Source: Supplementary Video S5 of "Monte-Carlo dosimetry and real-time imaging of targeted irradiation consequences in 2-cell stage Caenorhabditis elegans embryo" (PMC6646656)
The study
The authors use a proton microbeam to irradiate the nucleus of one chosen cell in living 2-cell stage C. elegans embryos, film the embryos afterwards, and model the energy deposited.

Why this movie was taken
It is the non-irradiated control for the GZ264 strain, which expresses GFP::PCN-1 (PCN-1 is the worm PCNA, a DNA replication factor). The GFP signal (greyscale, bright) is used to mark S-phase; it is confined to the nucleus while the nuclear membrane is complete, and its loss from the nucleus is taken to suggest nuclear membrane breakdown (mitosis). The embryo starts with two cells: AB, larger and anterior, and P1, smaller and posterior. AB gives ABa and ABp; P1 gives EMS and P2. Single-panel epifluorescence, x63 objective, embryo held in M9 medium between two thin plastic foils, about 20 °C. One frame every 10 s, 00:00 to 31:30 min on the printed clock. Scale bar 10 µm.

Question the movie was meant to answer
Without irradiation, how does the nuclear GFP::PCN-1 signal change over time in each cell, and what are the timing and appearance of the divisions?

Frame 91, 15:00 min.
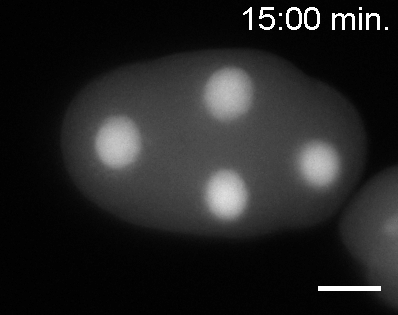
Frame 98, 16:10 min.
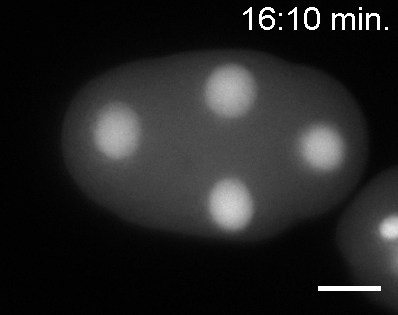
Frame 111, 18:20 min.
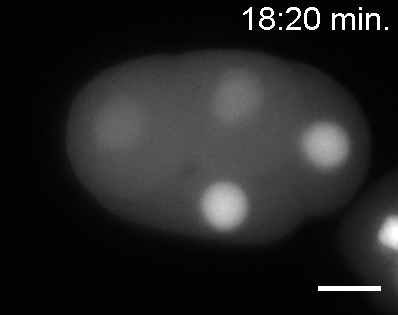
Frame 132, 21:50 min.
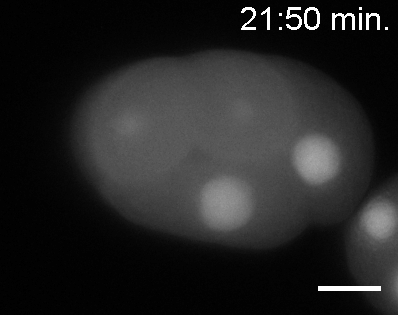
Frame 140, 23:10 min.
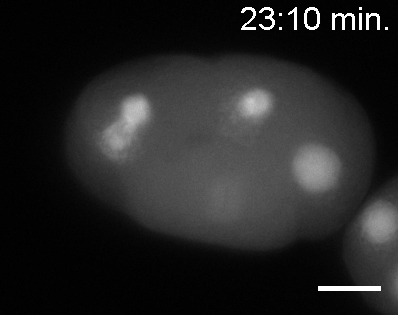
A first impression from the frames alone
A small PCN-1-poor pocket appears where three cells meet while AB-lineage cells are in mitosis, then disappears. Seen: a dark spot is just detectable between the cells at 16:10, is clear at 18:00-18:20, and becomes a roughly triangular patch a few micrometres wide at 20:40-22:30. It fades by 23:10-23:20 and is gone by 24:10, when the AB granddaughter nuclei are refilling. A fainter dark patch is present near the AB/P1 contact at 04:30-05:20, during AB division. The notes do not describe it. Inference: mitotic rounding may pull the cells apart at their shared corner, opening a transient fluid gap that closes as tension relaxes. It would be a very early, reversible version of an internal cavity, and could locally reduce signalling contact. Alternatives are an organelle or yolk cluster that excludes GFP, or a sliver of dim EMS cytoplasm beside bright mitotic cytoplasm. The faint onset before the AB-daughter cytoplasm clearly brightens argues weakly against pure contrast.

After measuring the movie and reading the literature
Tiny dark spot where three embryo cells meet
In one four-cell worm embryo a dim spot about two micrometres wide appears where three cells meet; it starts before the cells' nuclei open for division, a fainter one is seen in a second, irradiated embryo whose nuclei are still whole, and whether it is a gap between cells or an engulfed polar body is untested.

Two things cannot be tested here: what fills the spot, and whether it closes. There is no membrane marker, fluid dye or z-stack, and only one unirradiated GFP::PCN-1 embryo.

What is seen in that embryo is real. A dark spot about 2 µm wide emerges at the inner meeting point of ABa, ABp and EMS. Forced tracking makes it the deepest interior dip at every sample from frame 99 to 132, and it is darker than all surrounding sectors in 16 of 17 samples. It is angular, with tails along the borders, and travels with the junction. It starts about two minutes before the AB-daughter nuclei empty, though its first minute is near noise. Two samples, frames 114 and 117, show EMS pixels as dark.

The proposed cause, mitotic rounding, is weakened. In the irradiated embryo (S6) the AB daughters divide late. A fainter spot at the same junction is the deepest interior dip in all nine samples from frame 129 to 153, before the AB-daughter nuclei empty. It may go back to frame 105 or earlier, but at frames 117-126 it sinks towards noise, so continuity is unproven; overall it ranks first in 16 of 32 samples. It then fades as the AB daughters enter mitosis, the opposite of a rounding effect. This is one irradiated embryo, and a dim spot there need not be the same thing.

In S5 the spot deepens as GFP floods the AB cytoplasm, which would make any GFP-free space easier to see. Its apparent loss at frames 138-144 comes as the AB cytoplasm dims to the same level.

A small gap between cells fits the shape and place best, but that is inference. The main rival is the second polar body: in the H2B control it sits at nearly the same relative position, as Figs 3c and 5a also show. It looks rounder and wider there, about 3.5 µm. The early AB/P1 patch in S5 is a separate object without a repeat.

The passages, Figs 3 and 5 and supplementary text that I read do not mention the spot; the images of Figs S1 and S4 could not be opened. Small inner cavities before the 26-cell stage are already described. What is left as new is only a possible four-cell example, in one control embryo and, weakly, one irradiated one. H2B with a membrane marker would settle gap against polar body.

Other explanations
1. Internalised second polar body or its phagosome, GFP-poor: about 25%. For: in 1 of 1 H2B::GFP control (S3) it lies at relative x 0.42-0.44, y 0.44-0.57 (f100-124), against x 0.41-0.42, y 0.50-0.63 for the S5 spot; visible centrally also in Fig. 3c and 5a; published uptake 5±2 min after the 4-cell stage. Against: it looks round and about 3.2-3.5 µm wide (blurred by widefield), the spot about 2 µm and angular. Needed test (H2B or membrane marker in a GFP::PCN-1 embryo) not runnable.
2. Gap opened by mitotic rounding (first reader): about 12%. For: in S5, 1 of 1, it deepens from -2.7% to -6.6% as AB daughters enter mitosis; visibility gain gives the same trend. Against: onset about 2 min earlier in S5; present without AB-daughter mitosis in S6 and fading during it.
3. Yolk or organelle cluster, or midbody remnant: about 10%. P0 and AB midbodies are engulfed around this stage. Against for the main spot: angular shape at a cell border; not tested by any marker.
4. Dim EMS sliver or pure contrast: about 3%. Against: darker than EMS sector median at 14 of 14 samples. For: at f114 and f117 the darkest nearby EMS pixel equals or undercuts it.
Noise or camera defect is excluded in S5 by smooth tracking.

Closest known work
Nearest: PMC7721714 (CShaper atlas, opened, passages): a blastocoel of subtle inner cavities forms gradually at the embryo centre before gastrulation at the 26-cell stage, not yet systematically characterised. Same: small spaces between inner cell surfaces. Left as new: a possible one at the four-cell ABa/ABp/EMS corner, in 1 control and, more weakly, 1 irradiated embryo.
PMC11581207 (opened, passages): second polar body beside three blastomeres, internalised 5±2 min after the 4-cell stage; same place, no dark pocket described.
PMC5087666 (opened, passages): P0 and AB midbodies released and engulfed near this stage.
PMC12236823 (opened, passages): tricellular contact angles; no gap found.
PMC10070942 (opened, passages): mitotic swelling, ABa/ABp sphericity; no gap found.
PMC9148568, PMC6776615 (opened, passages): packing space and contact polarity; no inner pocket found.
PMC5769634: search only, not opened.

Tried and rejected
Plain difference-of-Gaussians was dominated by nuclear halos; nuclei were then masked. Half-depth areas that leaked outside (about 2,500 µm2) and f117 (8.6 µm2) were dropped. In S5 after f141 the minimum jumps beside the bright ABp-daughter nuclei and was not counted. In the first S6 search one sample (f117) jumped to another place, so forced tracking was added, which narrowed the S6 claim. S6's dark patch at f33-39 lies between the separating AB chromatin and does not repeat S5's early patch. Nine literature searches gave no four-cell pocket; two gave nothing on nematode cavities. Three-cell comparison by named cell was run in S5 only; S6 had the sector version.

